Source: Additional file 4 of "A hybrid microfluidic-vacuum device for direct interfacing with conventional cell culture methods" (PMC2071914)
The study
The authors build a microfluidic device held onto an ordinary culture dish by vacuum channels, so that gradients of soluble factors can be applied to cells already growing there, and test it in live-cell assays.

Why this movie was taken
It is part of a real-time live/dead assay. Telencephalic neural precursor cells from wild-type CD1 mouse embryos (E12.5) were plated on poly-D-lysine and laminin. Only the propidium iodide channel is shown (red); this dye cannot enter intact cells and marks dead ones. It was loaded for 30 min beforehand, to give a baseline of cells already dead. Medium with 50 mM hydrogen peroxide was put in the right inlet reservoir after imaging began; flow was 0.3 µl/min. The view is the gradient region, downstream of where three channels join into one 800 µm wide channel. Some cells become trapped at channel edges during setup. Single panel; images taken every 1 min; printed clock 00:00 to 02:00 (apparently h:min). No scale bar.

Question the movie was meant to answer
Does propidium iodide labelling change during the exposure, and if so, when and where across the channel?

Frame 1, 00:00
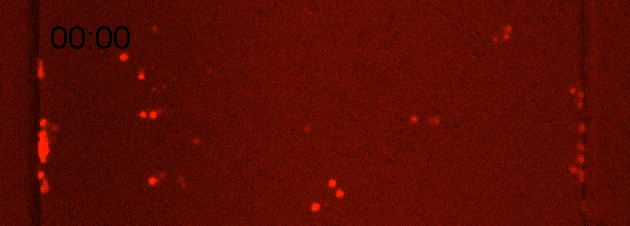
The system is a culture of mouse embryonic forebrain precursors, attached to laminin on the dish and now forming the floor of a microchannel. A healthy precursor keeps propidium iodide out with an intact plasma membrane. Once that membrane fails, the dye enters, binds nucleic acids and fluoresces strongly, so each bright spot reports lost membrane integrity. Living cells show here only as faint shadows where they exclude the dye-containing medium; a phase-contrast film of the same field shows them to be far more numerous than the spots, spread out in chains and clumps across the channel.

The experiment will deliver peroxide from the right inlet. At this slow flow the joined streams should run side by side and mix mainly by diffusion, so cells near the right wall should meet the highest dose. In oxidative necrosis, as known from other work, ATP loss and a failing cytoskeleton let the cell swell and bleb before the membrane ruptures [PMC3513597], so labelling should lag behind the injury.

At 00:00 the culture is at baseline. Roughly thirty cells or small clumps are already permeable, most brightly in an aggregate along the left wall, with a string along the right wall and scattered spots between, many of them on or beside living clumps. The wall cells were probably trapped and crushed during setup; the others may have died during dissociation or plating. None of this death can yet be credited to peroxide, and this channel alone doesn't give the surviving fraction.

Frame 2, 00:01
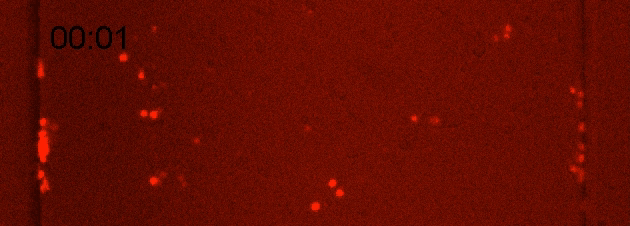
The culture stays at baseline over this first minute: the precursors that were already permeable remain labelled in the same places, and no cell, even along the right wall where the dose should become highest, clearly joins them. The labelled nuclei hold their brightness, as expected if 30 minutes of loading had largely saturated their nucleic acids with propidium iodide. The dead cells also stay put, including single ones in mid-channel, so they are still stuck to the floor and the slow flow is not carrying them off. Small differences in the faintest spots are no larger than frame-to-frame noise.

This stability doesn't show that the cells resist peroxide. The oxidant was added only after imaging began and may not have reached this stretch yet. Even if it has, precursors could already be losing antioxidant capacity and ATP behind membranes that still exclude the dye, which this channel can't reveal.

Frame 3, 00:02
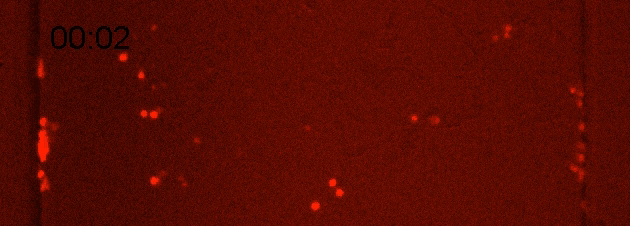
The culture is still at baseline two minutes in. The precursors that were already permeable stay labelled and in place, and no cell clearly gains propidium iodide anywhere across the channel, including along the right wall. A faint spot low on that wall was already there a minute ago, so it isn't a new death.

The haze between cells is dimmer than a minute ago, but by the same amount on both sides of the channel and beyond its walls, where no medium flows. That is a fluctuation in illumination, not thinning of the unbound dye, so a membrane that fails later should still find dye outside it.

Two minutes is probably too short for peroxide to arrive and also exhaust a cell's defences to the point of rupture, so the lack of new labelling says little yet about dose across the channel.

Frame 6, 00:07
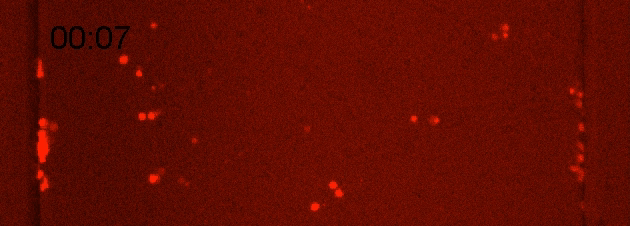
By seven minutes peroxide has produced no clear wave of membrane failure. The population of permeable precursors is almost the same as before, and the string along the right wall, where the dose should be highest, gains no obvious member. Some dim cells look brighter and more compact, including those near the top on both sides of the channel. That pattern doesn't follow the expected gradient, so a small focus change explains it better than fresh dye entry. One or two very faint specks left of centre are too weak to call new deaths.

Several dead cells in the left part of the channel have shifted by a few micrometres, taking the 800 µm width as scale, so my earlier remark that they stay put needs softening. They move in different directions while the wall cells hold still, which argues against stage drift or simple washing downstream. Probably they are loosely tethered, or nudged by unlabelled living neighbours.

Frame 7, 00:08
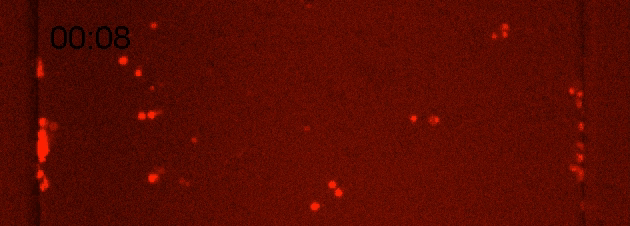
The precursors still show no peroxide-induced loss of membrane integrity. Over this minute no cell newly takes up propidium iodide, and the string along the right wall, where exposure should be greatest, keeps the same members at about the same brightness. The very faint specks left of centre that I hesitated over at 00:07 have sunk back into the background, so they weren't clearly the start of new deaths.

The haze is dimmer again, evenly across the channel and beyond its walls, so the lamp or camera is responsible and the specks may have faded with it. A few dead cells in the left part of the channel moved again by only a micrometre or two, in differing directions, consistent with loose tethering.

Early injury is hidden from this dye but probably under way. In the phase-contrast film of the same field, precursors on the right and in mid-channel have already pulled in processes and begun to round up by now, as cells in the undiluted peroxide stream also do while cells in peroxide-free streams stay spread. Some peroxide has therefore probably arrived, and membranes still exclude the dye.

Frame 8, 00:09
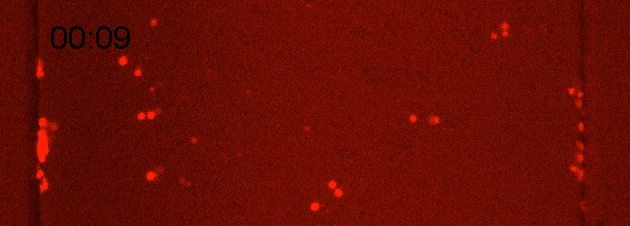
The precursors still hold their membranes intact: no cell clearly gains propidium iodide in this minute, and the cells along the right wall, nearest the peroxide stream, show the same members. Some of those look crisper, but so do dim cells on the left, so a slight focus change is likelier than dye entry. Faint specks left of centre are visible again, and another lies near the top right. They flicker with focus and illumination, so I can't call them deaths, but I dismissed the earlier ones too firmly at 00:08.

The haze has brightened everywhere, including beyond the channel walls, which again points to fluctuating illumination and says nothing about dye supply.

Two dead cells on the left shifted by about 4 to 5 µm while their neighbours and the wall aggregate barely moved. That fits loose attachment, with flow or living neighbours probably tugging them.

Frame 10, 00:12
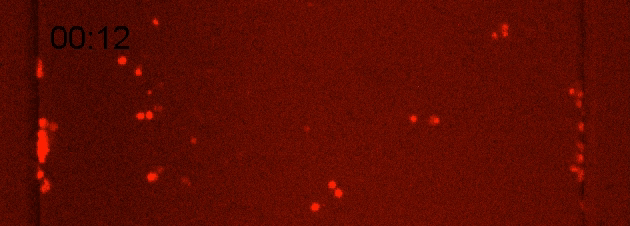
The precursors still show no peroxide-induced membrane failure at twelve minutes. No cell newly takes up propidium iodide anywhere across the channel, and the string along the right wall, where exposure should be greatest, gains no member. The faint specks left of centre and near the top right have faded again, so they still can't be counted as deaths.

The haze is dimmer by the same step on both sides and beyond the channel walls, so lower illumination explains it, along with the dimming of weakly labelled cells; dye dilution isn't needed.

On the left, one small dead cell moves by about 5 µm, and a bright pair edges away from its dim neighbour, while nearby cells shift by only 1–2 µm in other directions. Such uneven movement is hard to attribute to flow alone. These corpses lie on or against a clump of living precursors that is still changing shape in the phase-contrast film of this field, so living neighbours are probably shifting them, though contact alone doesn't prove who is pulling.

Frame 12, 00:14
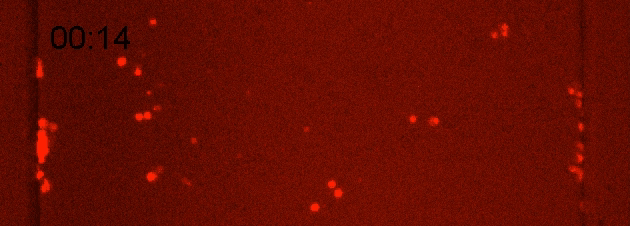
The precursors still show no peroxide-driven wave of membrane failure at fourteen minutes. The string along the right wall, where exposure should be greatest, gains no member, and its cells grow no brighter. A few extremely faint specks, one beside the small lower-middle group and one high on the left, are visible only now and are too weak to count as dye entry.

The specks left of centre return in the same places each time. They are probably real objects, such as weakly labelled debris or out-of-focus dead cells, rather than pure noise.

On the left, the uppermost dead cell slides about 4 µm toward the wall, roughly evenly over the two minutes. The bright pair below it moves 2–3 µm the same way, and its dim neighbour now travels with it. About 1 µm of this is shared with the wall cells and is probably stage drift. The rest fits loosely anchored corpses carried by flow or living neighbours, though the shared direction makes independent tugging less compelling than I suggested at 00:12.

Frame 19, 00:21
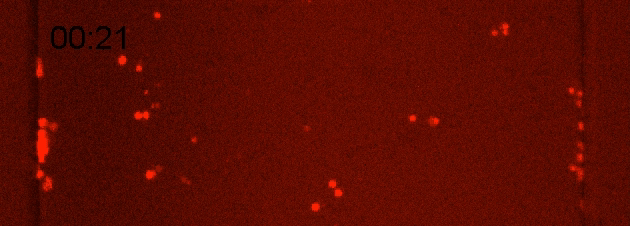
The precursors still show no peroxide-driven membrane failure at 21 minutes. Even along the right wall, where exposure should be highest, the string of permeable cells gains no member and grows no brighter. The faint specks in mid-channel have sunk into the background again, so none has become a labelled cell.

What changes is the movement of dead cells on the left. The uppermost one creeps slightly toward the wall, stalls until about 00:19, then reverses, moving roughly 10 µm up and away from the wall in two minutes. The small cell below the bright one shifts about 5 µm, while most mid-channel and right-side cells move only 1–2 µm, much of it probably stage drift. Steady flow wouldn't reverse one corpse without its neighbours, so I leaned too far from independent tugging at 00:14. Unseen living precursors are probably pulling on it, which would mean some on the low-dose side remain motile, though a slipping tether could also explain it.

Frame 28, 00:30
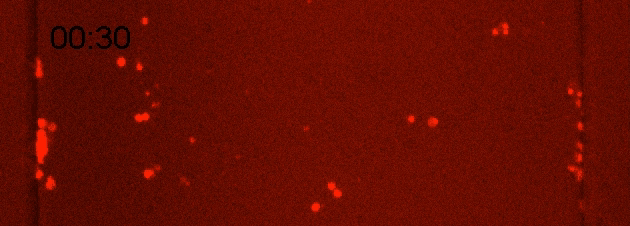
The precursors still keep propidium iodide out at 30 minutes. No cell is clearly newly labelled, and the string along the right wall, where the dose should be highest, gains no member. Several mid-channel specks, and one near the top right, are discernible again where specks appeared before, so they look like weakly stained debris or out-of-focus dead cells rather than fresh deaths. One cell of the right-of-centre pair looks rounder and fuller, but it was already permeable, so this is probably focus.

The uppermost dead cell on the left has turned back toward the wall. It moves about 5 µm by 00:23, pauses, covers most of the remaining distance between 00:25 and 00:27, then nearly stops, ending roughly 20 µm from where it began. Most other cells shift only a few micrometres. A second reversal with pauses fits a corpse pulled by an unseen motile precursor, though one swinging on a loose tether remains possible. If cells are pulling it, some on the low-dose side still have ATP and working cytoskeletons.

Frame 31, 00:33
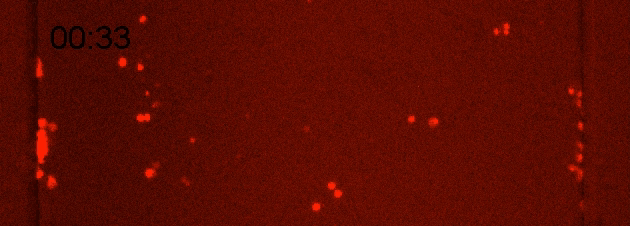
The precursors still show no peroxide-driven membrane failure at 33 minutes. No cell newly takes up propidium iodide, and the string along the right wall, where exposure should be highest, keeps the same members at similar brightness. Late arrival of peroxide is no longer the likely reason: in the phase-contrast film of this field the precursors right of the midline have already withdrawn most processes and rounded. They are probably injured, losing ATP and antioxidants behind membranes that still hold. Even in the undiluted peroxide stream upstream, labelling has hardly risen by this time, so the delay seems to belong mostly to the cells.

The haze dims over the last two minutes, equally inside and outside the channel, and the faint mid-channel and top-right specks fade with it, so this is illumination and not dye washout.

The uppermost dead cell on the left creeps a few micrometres further toward the wall and upward, as most others shift 1–2 µm the opposite way, probably mostly stage drift. It now lies against a living precursor in the phase-contrast film, so being carried by that cell is likelier than swinging on a slack tether.

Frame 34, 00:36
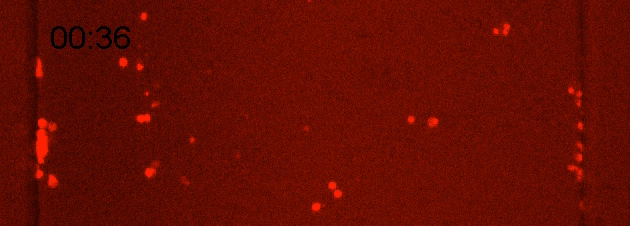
The precursors still show no peroxide-driven membrane failure at 36 minutes. Along the right wall, where exposure should be highest, the permeable cells keep the same membership and similar brightness, so any oxidative injury there has not yet opened membranes to propidium iodide. Extremely faint specks lie between the uppermost dead cells on the left, clearest in the last two minutes. They are far weaker than a labelled nucleus and sit on the presumed low-dose side, so debris or a focus change is likelier than the start of dye entry. The known mid-channel specks flicker as before.

The uppermost dead cell on the left climbs about 4 µm over the three minutes, a micrometre or two in each, while the other cells shift by about 1 µm or less. It no longer heads for the wall. In the phase-contrast film of this field it is pressed against a living precursor, so this stop-and-go motion is probably that cell carrying its dead neighbour, which would mean some precursors on the low-dose side still have working cytoskeletons.

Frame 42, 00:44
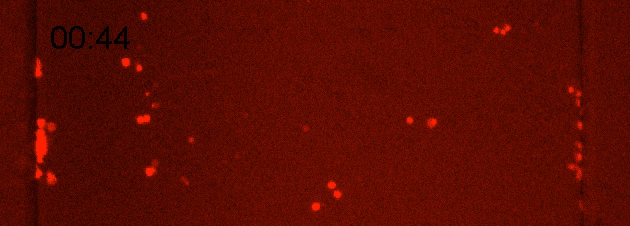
The precursors still show no peroxide-driven membrane failure at 44 minutes. No cell clearly gains propidium iodide, and the string along the right wall, where exposure should be highest, keeps its members without brightening. The specks among the upper left cells have faded, which supports debris or focus over early dye entry. Another very faint mid-channel speck comes and goes, too weak to call a death.

What moves are cells already dead. On the left, a large bright cell closes about 5 µm on its smaller neighbour, pausing around 00:40 before moving again, while the wall cells shift only about 1 µm. In the trio near the upper right, one cell slips a few micrometres sideways by 00:39, opening the cluster into a row, and then holds. Loose attachment is therefore not confined to the low-dose side. Unseen living precursors may be moving both, but slipping tethers or settling could also do it, so neither shift proves that nearby cells are alive.

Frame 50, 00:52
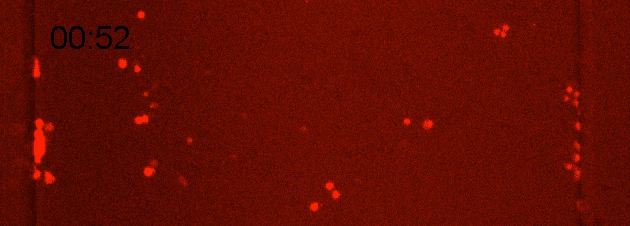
The first credible new loss of membrane integrity appears on the high-dose side. A precursor just inside the upper right wall becomes labelled beside three already permeable cells. It isn't distinguishable there at 00:45, is present by 00:47 and strengthens through 00:52, unlike the flickering specks. The phase-contrast film of this field shows a rounded, bright-rimmed cell already at that spot, which shrinks and darkens as the label comes up, so this is a cell failing in place and not a corpse rolling in. Propidium iodide has entered through its failing membrane and bound nucleic acids, probably after oxidative damage and ATP loss. The location and delay fit peroxide, but one cell isn't yet a gradient response. The rest of the right-wall string gains no clear member, and neither does mid-channel or the left. A speck near the upper right trio is sharper at the end, but too small to call a nucleus.

The trio itself closes from a row back into a triangle as one dead cell shifts a few micrometres, so the "hold" I noted at 00:44 was temporary. Cells across the field also jump together by about 6 µm after 00:49, which is stage drift.

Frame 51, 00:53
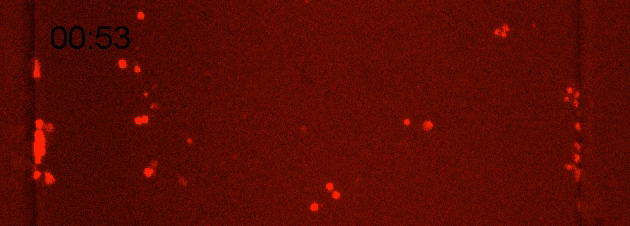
The precursors lose no further membrane integrity in this minute. The newly labelled cell inside the upper right wall is still there beside its three permeable neighbours, as expected for lasting dye binding in a cell that failed in place. No other cell on the right wall, in mid-channel or on the left clearly joins it, so one death on the high-dose side still isn't a gradient response. If peroxide caused it, its neighbours may differ in antioxidant reserve or local exposure, or may be injured behind membranes that still exclude the dye. The phase-contrast film of this field favours the second: most precursors on this side are rounded by now, and one in the chain below the right-of-centre pair has a dark, smooth swelling pressed against it, as blebbing before rupture would produce.

The haze dims by the same amount inside and outside the channel, and the speck near the upper right trio weakens with it, so that speck still can't be counted as a nucleus. Strongly labelled cells hold their signal, so this is illumination and not dye loss. The dead cells shift by only about 1 µm, mostly together, which is probably stage drift.

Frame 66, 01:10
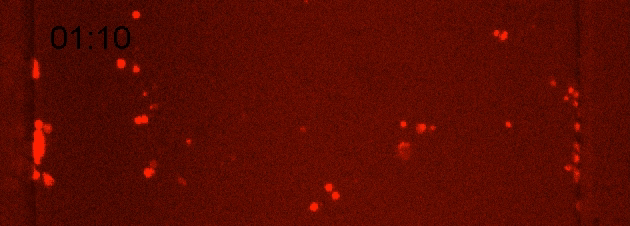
Precursors on the peroxide side are now losing membrane integrity one after another. Below the right-of-centre pair, a broad, diffuse object is barely detectable at 00:55 and brightens over the next 15 minutes. In the phase-contrast film of this field, a rounded precursor there had a smooth dark swelling against it that grew before any label; the dye appears over the cell first and over the swelling afterwards. That order fits oncosis, in which a cell short of ATP swells and blebs before its membrane becomes permeable [PMC3513597]. Another cell, just inside the upper right wall, emerges faintly around 01:05 and is clear by 01:10, again where a rounded cell already stood. A small spot beside the pair appears only at 01:09–01:10 and remains provisional, possibly a shed fragment.

One bright spot is not a new death here. Between the pair and the right wall a cell goes from nothing to full brightness between 00:54 and 00:55, and in the phase-contrast film a small dark body lands beside a rounded living cell in that same minute. It was already dead when it arrived.

The left half gains no clear label, so a gradient response is now plausible, though few cells are involved. The string along the wall itself adds none, perhaps because most cells there were already dead. The staggered timing probably reflects differing local dose and antioxidant or ATP reserves.

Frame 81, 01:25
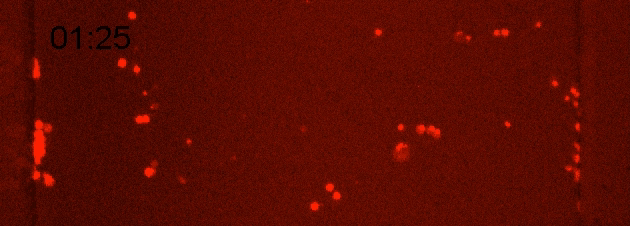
Membrane failure is now spreading among the precursors, but only on the peroxide side. The provisional spot beside the right-of-centre pair brightens into a nucleus-sized signal, so my shed-fragment suggestion was probably wrong. A touching neighbour starts taking up propidium iodide by 01:13 and brightens through about 01:20, probably because cells in a clump share a similar dose. Another precursor, near the top and only modestly right of the midline, appears by 01:20 and quickly becomes bright. Two more, just left of the upper right trio, fill slowly from 01:20 and remain dim. A cell beyond the trio, near a speck I had taken for debris, emerges from 01:15 and is clear by 01:25.

The left half still adds none, strengthening the gradient reading. Yet cells don't fail strictly from wall to midline, so individual antioxidant and ATP reserves probably matter too. One spot at the top edge appears only at 01:23 and is more likely a corpse passing in the flow than a death.

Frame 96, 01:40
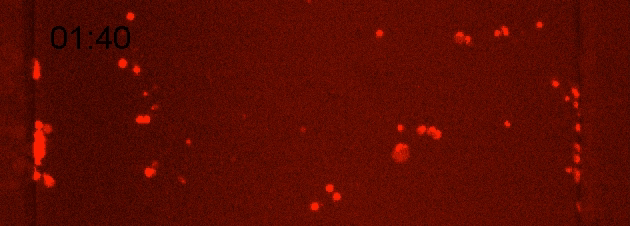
Between 01:25 and 01:40 the peroxide-side precursors mostly complete membrane failures that had already begun; no clearly new cell becomes permeable. The broad object below the right-of-centre group, at first bright mainly along its upper edge, fills gradually until propidium iodide signal covers nearly all of it. At nearly 30 µm it is far larger than one nucleus. In the phase-contrast film of this field it coincides with a rounded cell and the large, smooth, dark swelling that had inflated against it, so the most likely reading is one cell with a giant bleb: its nucleic acids label first, and the bleb fills as dye and perhaps leaked nucleic acid spread into it. A second swollen cell pressed against the first remains possible, but a larger clump doesn't fit. The larger of the two dim cells left of the upper right trio also brightens in place, from a faint, patchy disc to a strong signal, over another dark swelling in the phase-contrast film.

The left half still adds none, so the gradient reading stands. The pause elsewhere on the right could mean few susceptible cells remain or that survivors have larger antioxidant reserves; labelling alone can't separate these. In the trio, one corpse shifts upward by a few micrometres, consistent with loose attachment.

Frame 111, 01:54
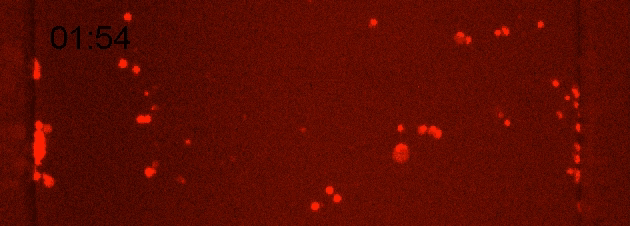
Membrane failure resumes among the precursors, again only on the peroxide side. One just inside the right wall begins taking up propidium iodide by 01:48 and brightens in place through 01:54. Another, beside the lone labelled corpse between the right-of-centre group and that wall, is detectable from about 01:50 and stronger at 01:54. Its signal has a compact part and a dim, broad part, and in the phase-contrast film of this field that cell had already ballooned into a translucent swelling minutes before any dye entered, as expected if blebbing precedes leakage. The left half still adds none, so the gradient reading strengthens, and the pause I noted at 01:40 was not exhaustion of susceptible cells: some were injured but still sealed.

The cell near the top, just right of the midline, which became permeable around 01:20, holds still until about 01:46, slides roughly 12 µm by 01:49, creeps a few more and stops. Labelled neighbours elsewhere barely move, so general drift can't explain this. In the phase-contrast film its whole small clump shifts with it, so the group has probably lost part of its hold on the laminin and been carried by the flow until it caught again.

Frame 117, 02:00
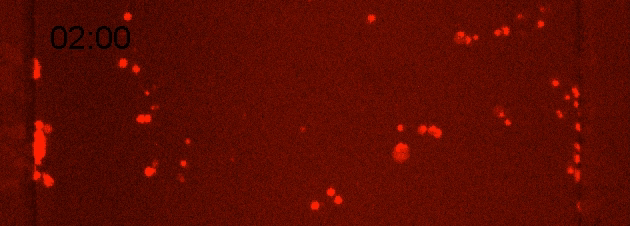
Precursors keep losing membrane integrity, and one on the left side now joins them. Next to the dim lower-left cell, propidium iodide is faint at 01:55, clear by 01:56 and bright from 01:57. In the phase-contrast film of this field a cell already sits there and shrinks as it labels, so this is failure in place and not a corpse drifting in. Peroxide may have diffused that far, but a background death from culture or flow stress is also possible.

The peroxide side still adds more: a spot beside the two cells left of the upper right trio becomes distinct by 01:58, and two fainter ones emerge near the top right. The cell that had begun leaking before 01:54 strengthens. The top cell right of midline creeps about 6 µm further, so it had only paused.

Across two hours, labelling rises after roughly 45 minutes and mostly right of the midline, supporting a delayed, dose-biased response. A companion propidium film of the separate streams helps with causation: the two peroxide-free streams gain essentially no label in two hours, while the undiluted peroxide stream also waits about 50 minutes and then gains many. Mortality still can't be read here, because most rounded precursors remain unlabelled at the end.

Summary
Embryonic forebrain precursors attached to laminin exclude propidium iodide while their plasma membranes are intact. When a membrane fails, the dye binds nucleic acids and marks that cell as dead. At 00:00 roughly thirty cells or clumps were already permeable, many along the walls, probably from setup or plating. Despite peroxide in the right inlet, no new label was convincing for about 45 minutes. The phase-contrast film of the same field shows precursors retracting and rounding within the first quarter hour, so the delay is mostly injury hidden behind intact membranes and not late arrival.

The first credible new label appeared beside the upper right wall between 00:45 and 00:47. From 00:54 to 01:25 more precursors failed, all right of the midline; one bright spot at 00:55 was a corpse that landed there. Between 01:25 and 01:40 earlier failures mainly filled in, and by 01:48 new ones had resumed. By 02:00 about fourteen cells had been added on the right, a few still faint, against one on the left, at 01:55–01:57. Several failing cells swelled or blebbed before they labelled.

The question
Yes, propidium iodide labelling increases, late and unevenly across the channel. The frames at 00:00, 00:09 and 00:33 show essentially the same permeable population; 00:53 shows one addition near the right wall. Comparing 00:53 with 02:00 shows the main rise, from right of the midline to the right wall, while the left gains one clear cell.

The movie answers when and where labelling changes clearly, but alone answers only partly whether a peroxide gradient caused it. A companion propidium film supplies the control: the two peroxide-free streams gain essentially no label in two hours, while the undiluted peroxide stream gains many, also after about 50 minutes. Peroxide was still not imaged, few cells responded, and failure did not proceed strictly from wall to midline.

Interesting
1. Failure times on the peroxide side were staggered by over an hour, and cells near the midline sometimes failed before cells nearer the wall. Precursors may differ in catalase, glutathione or cell-cycle state. I am fairly sure of the stagger, unsure of the cause. Uniform peroxide with a glutathione or ATP reporter plus propidium iodide would test it.

2. Swelling came before dye. The object below the right-of-centre pair, nearly 30 µm across, filled from about 00:54 to 01:40; phase contrast shows a cell with a smooth swelling that inflated first, and other cells did the same. In other work, oncosis runs from ATP loss through blebbing to rupture [PMC3513597]. I am fairly confident of the order, less sure that each swelling belongs to the cell beside it. A membrane marker with confocal imaging and an ATP reporter would help.

3. The uppermost left dead cell moved in stops and reversals, ending about 40 µm from its start. At first it stood alone and was probably just loosely held; from about 00:20 phase contrast shows a living precursor reaching it and then lying against it. I am sure of the movement and fairly confident that living cells carried it later. Flow-off and actin-inhibitor tests would settle this.

